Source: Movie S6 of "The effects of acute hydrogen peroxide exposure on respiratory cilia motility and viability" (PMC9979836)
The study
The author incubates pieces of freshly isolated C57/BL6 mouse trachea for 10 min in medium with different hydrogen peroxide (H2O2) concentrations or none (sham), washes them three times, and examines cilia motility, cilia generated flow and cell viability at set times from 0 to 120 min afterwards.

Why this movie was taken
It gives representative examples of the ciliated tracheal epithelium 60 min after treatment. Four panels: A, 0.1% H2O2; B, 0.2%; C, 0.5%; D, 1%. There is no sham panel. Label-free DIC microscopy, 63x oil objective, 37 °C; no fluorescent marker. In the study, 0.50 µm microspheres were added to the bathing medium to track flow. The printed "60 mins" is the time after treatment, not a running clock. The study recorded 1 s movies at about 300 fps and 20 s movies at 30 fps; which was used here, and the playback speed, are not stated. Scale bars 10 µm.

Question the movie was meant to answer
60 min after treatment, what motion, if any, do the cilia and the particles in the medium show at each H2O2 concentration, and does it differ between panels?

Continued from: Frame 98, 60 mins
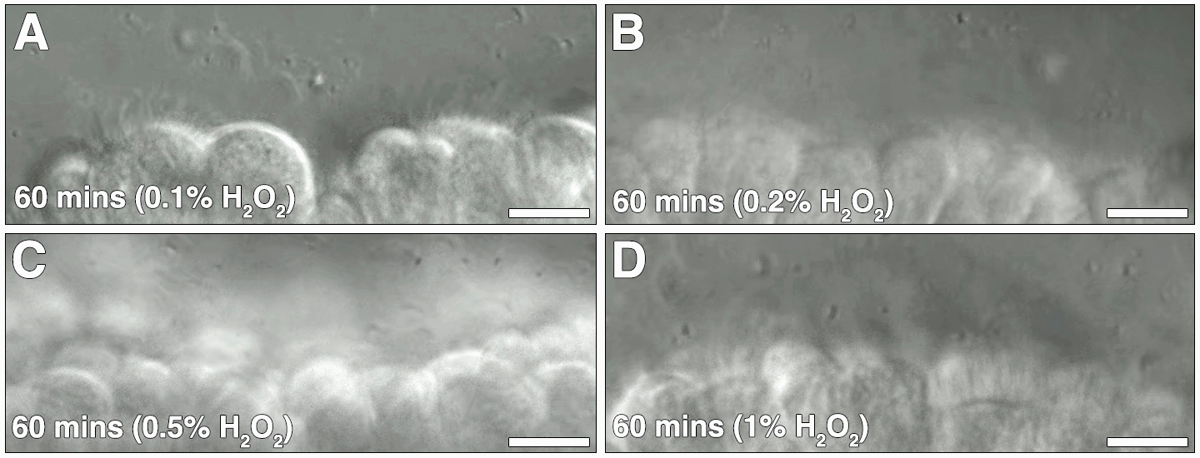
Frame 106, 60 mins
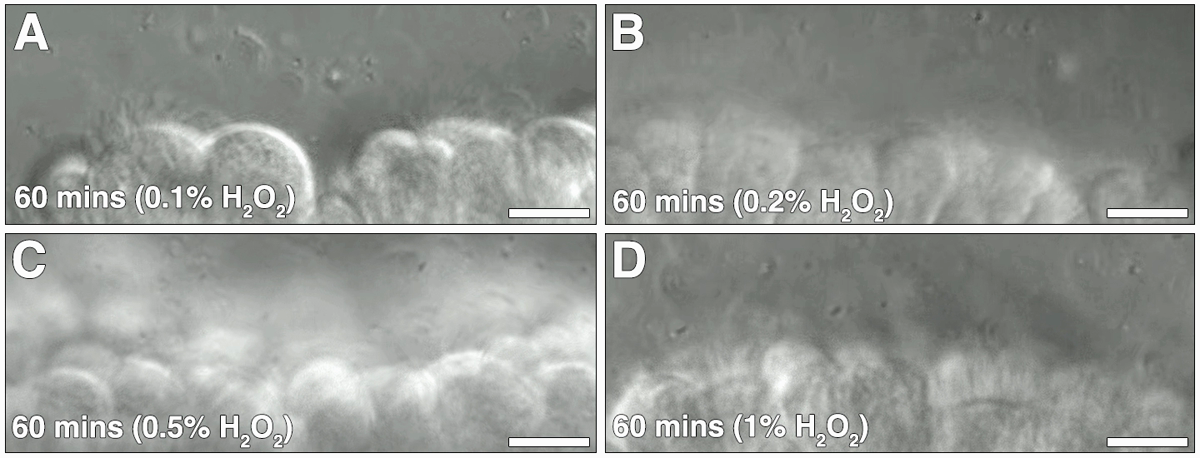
At 0.1%, one particle pauses while the fluid around it keeps flowing. The bright particle beside the large dome barely progresses at first, then advances, ending about 2 µm farther along and slightly farther from the cells. Meanwhile every other traceable particle also ends farther along, by about 1.4 µm on average, with the early frames only a little slower than the late ones, and the dome stays fixed. The pause is therefore mostly Brownian motion on top of a slow current, with perhaps a modest late quickening. Weak pumping could produce such a flow. Shafts on the left tuft spread into more distinct strands and then merge again, compatible with active bending, although no stroke and recovery is resolved.

At 0.2%, the followed particles continue by about 2 µm over cells whose surface still flickers rhythmically, so the flow persists.

At 0.5%, particles mostly stay within about 1 µm or fade from focus, while the hazy patches over the cells keep flickering. At 1%, the attached row keeps its pattern and particles show no transport along it, still consistent with immotile cilia.

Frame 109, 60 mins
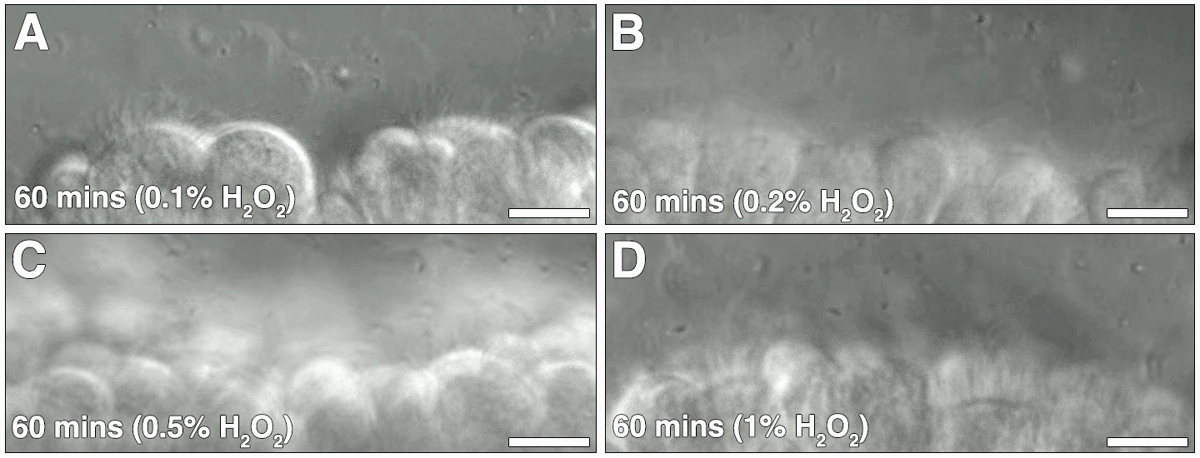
The flows at 0.1% and 0.2% carry on at about their usual pace; this interval is only three frames long, so distances are small. At 0.2%, the defocused particle advances about 0.6 µm along the surface and most others share its direction. The surface of the cells below still flickers, in keeping with beating cilia.

At 0.1%, the bright particle beside the large dome moves about 1 µm farther the same way, and most others follow, while a neighbour barely shifts. Over so few frames Brownian steps are nearly as large as the flow, so this unevenness says little about the cilia. Shafts on both tufts separate into more distinct strands above fixed cells, which suits active bending, though refocusing could contribute and no stroke is resolved.

At 0.5%, the most distinct particle shifts under 0.5 µm and returns, as expected for Brownian jitter in nearly still fluid. At 1%, the upright row keeps its pattern and nearby particles move under about 1 µm, still consistent with immotile, attached cilia.

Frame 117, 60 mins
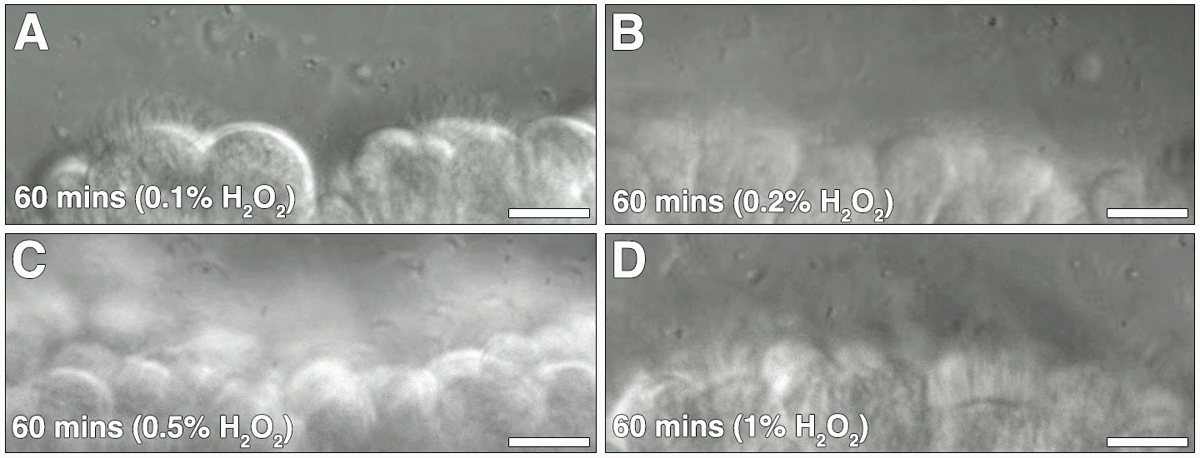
At 0.2%, the flow along the surface continues: the defocused particle advances about 2.5 to 3 µm above stationary cells, the sharper one about 1.5 µm, and nearly all others go the same way. Unequal steps may reflect different depths or Brownian motion on top of one flow. Rhythmic flicker over the cells still points to beating cilia beneath it, although the soft fringe shows no stroke.

At 0.1%, the bright particle beyond the large dome also moves about 2.5 µm along the surface in small steps, its faint neighbour keeps pace, and nearly all other particles move forward. Shafts on both tufts change lean and end as more separate strands over fixed cells; dynein-driven bending is the best explanation, but refocusing could also separate them.

At 0.5%, particles shift little and share no direction over this interval. At 1%, the row keeps its pattern and nearby particles jitter within about 1 µm, consistent with attached but immotile cilia moving no fluid.

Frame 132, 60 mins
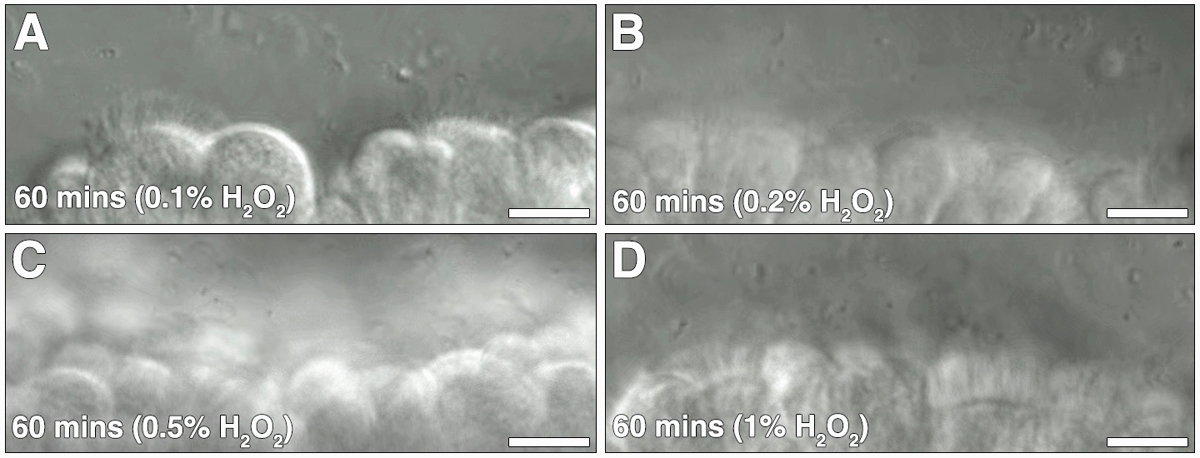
At 0.1%, the fluid carries its contents farther along the surface. The bright particle beyond the large dome creeps at first, then advances in several larger steps near the end, covering almost 5 µm in all, while its neighbours keep a steadier pace. Its late burst is therefore not a burst of the whole flow. By contrast, a small particle in the cleft between the cells, while visible, hardly moves, as expected where nearby walls slow the fluid. Shafts on the left tuft separate and merge again over fixed cells, so active bending remains the best explanation, but no stroke is resolved.

At 0.2%, the defocused particle advances about 3 µm in the continuing drift, with rhythmic flicker still present over the cells. All four recordings freeze together for two frames midway, which is a repeated image and not a pause in pumping.

At 0.5%, jitter dominates, with a slight net creep along the surface. At 1%, the upright row keeps its pattern and nearby particles show no net travel, consistent with immotile cilia.

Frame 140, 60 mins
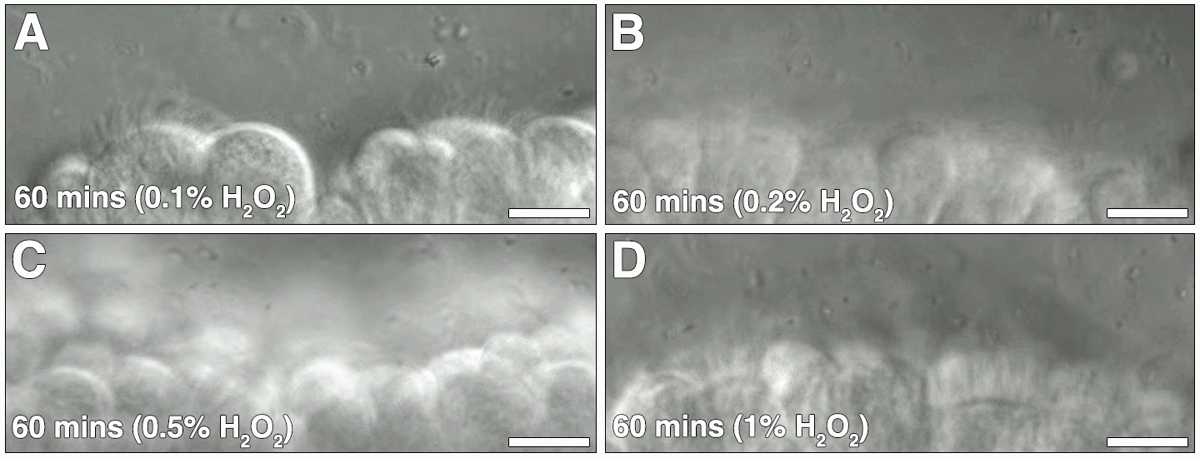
At 0.1%, the medium near the second tuft keeps flowing along the surface. The bright particle, now over those cilia, advances by about 4 µm while rising 1 to 2 µm away from the cells. It darkens and looks lobed, so it is probably a turning or refocusing cluster. Nearly all other traceable particles also move forward, by about 1 µm on average, though a curved filament above the large dome mostly jitters. The cluster moves faster than most particles here, and its position just above the tuft's tips is where local pumping should be strongest, but a current varying with depth could do the same. Shafts on the left tuft loosen and lean toward the dome over fixed cells, compatible with active bending, with no resolved stroke and recovery.

At 0.2%, the defocused particle drifts on by about 1.5 µm, slower than earlier now that it is near the tissue edge, and every other particle shares its direction. At 0.5%, particles turn and jitter without shared travel. At 1%, the attached row keeps its pattern, consistent with immotile cilia.

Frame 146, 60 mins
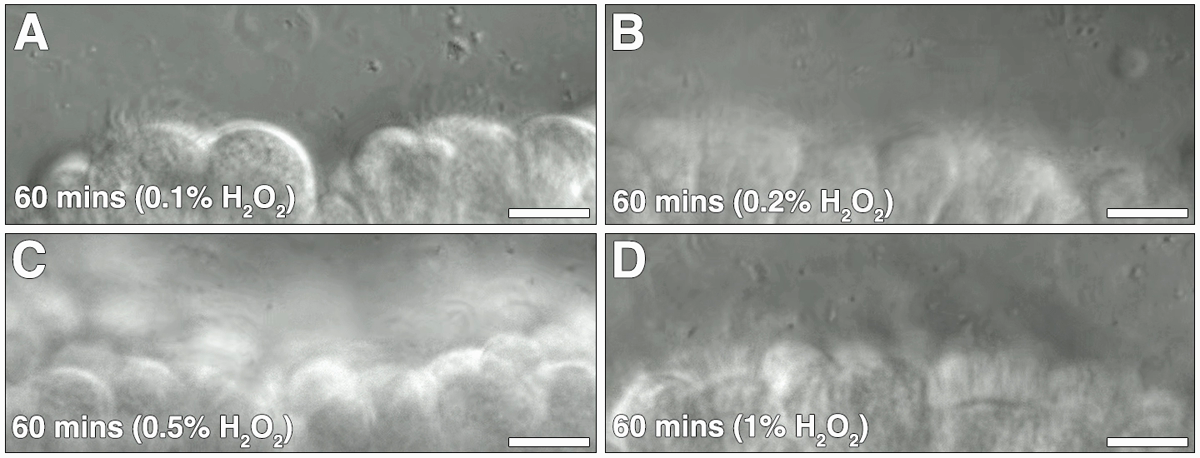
At 0.1%, the medium over the second tuft keeps flowing along the surface. The turning particle cluster advances 2 to 3 µm and rises 1 to 2 µm farther from the cells, in uneven steps, while particles elsewhere gain about 0.5 µm on average. Its motion away from the surface could reflect fluid being lifted by the tuft or a current deflected over the uneven tissue, so the rise alone does not settle what drives the flow. Shafts on the left tuft end more separate and lean away from the large dome, which itself stays fixed. Active bending remains the best explanation, without a resolved stroke and recovery.

At 0.2%, all traceable particles move on along the surface, by about 1.4 µm on average, and the defocused one keeps that pace, so the flow persists at about its usual rate. At 0.5%, a traceable particle jitters by less than 1 µm and ends almost where it began, as expected in nearly still fluid. At 1%, the attached row keeps its pattern and nearby particles barely travel, consistent with immotile cilia.

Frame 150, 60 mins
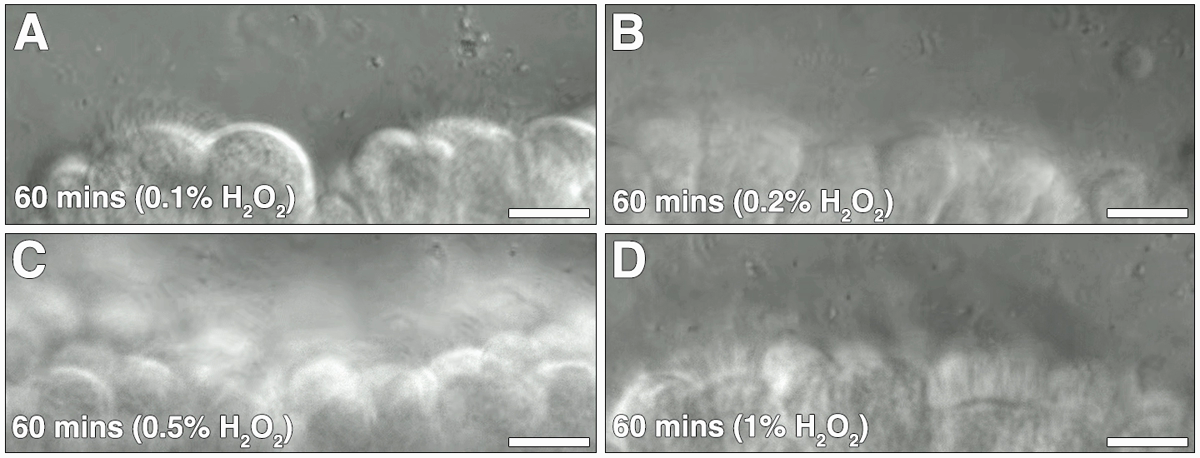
At 0.1%, slow flow over the second tuft continues: the turning particle cluster advances about 1.5 µm along the surface in small steps, rising slightly, and nearly all other particles move forward. A smaller particle over the cleft between the cells moves less than 1 µm, so transport still differs by place or depth. Shafts on the left tuft change from loose strands leaning away from the large dome to a denser, more upright fringe reaching back to its edge. That return of lean over fixed cells suits irregular active bending, but it is not a resolved power and recovery stroke.

At 0.2%, the large defocused particle creeps about 0.5 µm onward and most others gain slightly more, so flow continues to the end, over cells whose surface still flickers. At 0.5%, a small particle moves under 0.5 µm, then fades as it probably leaves the focal plane, and the rest gain only about 0.2 µm. At 1%, the attached row keeps its pattern, consistent with immotile cilia.

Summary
Multiciliated cells clear the airway when axonemal dyneins spend ATP to bend their cilia in coordinated strokes that push fluid along the epithelium. H2O2 could disable the dyneins, deplete ATP or kill the cells. Every frame is stamped 60 mins, so I can give only order within the clip. From first frame to last, fluid flowed one way along the surface at 0.1% and 0.2%, at about 0.18 and 0.20 µm per frame, without lasting stalls or surges. At 0.1%, both tufts kept changing lean over fixed cells. At 0.2%, single cells flickered rhythmically, each with its own period, as beating cilia would make them do. At 0.5%, a few hazy patches also flickered rhythmically, and particles crept the same way at only about 0.05 µm per frame. At 1%, the upright row held its pattern and particles had no net drift. No large dome visibly ruptured; viability was not measured here.

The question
The panels differ. Flow is clear at 0.1% and 0.2%, barely detectable at 0.5% and absent at 1%. Cilia move visibly at 0.1%; rhythm implies beating at 0.2% and probably in patches at 0.5%; at 1% I detect no stroke. Ciliary pumping is the best explanation for the flow, because it runs with ciliary motion and vanishes where cilia stand still, but these are separate samples and convection is not excluded. In the study's 60 min sham recording, particles move roughly 0.6 µm per frame, so treated tissue pumps more weakly if the frame interval is the same. Brownian jitter at 1%, if these are the 0.5 µm spheres, implies a few tens of milliseconds per frame, so these are probably the 30 fps recordings. Flow would then be about 5 to 6 µm/s at 0.1% and 0.2%. Wild-type trachea beats near 20 Hz (PMC12566158), faster than 30 fps can follow, so an unresolved stroke does not mean an absent one, and the apparent periods cannot be read as beat frequencies.

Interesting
The most heavily dosed cilia are among the best ordered. Upright, attached cilia at 1% suggest motor failure or ATP loss, perhaps with fixation-like oxidation of proteins, rather than shedding. I am fairly confident of the immobility, but not the cause. Adding ATP to permeabilised cells would separate starved from damaged dyneins; electron microscopy could show axonemal damage.

At 0.5%, some cells seem to beat while the fluid hardly moves. Sparse or uncoordinated beating may fail to add up to flow, so motility and clearance could fail at different doses. Confidence is moderate, because haze hides the shafts. Recording the same cells at 300 fps with beads would test it.

At 0.1%, flow is slowest close to the cells, fastest roughly 5 to 7 µm above them, near the cilia tips, and no faster farther out. That favours pumping at the tips over a broad current, though the fall-off is slight. Tracking beads by depth beside ciliated and cilia-free patches, with a dynein inhibitor, would decide.

Curved filaments float at 0.1% and 0.5%. They could be detached cilia or mucus strands; confidence is low. Acetylated tubulin and mucin staining of the medium, with counts against sham, would tell.

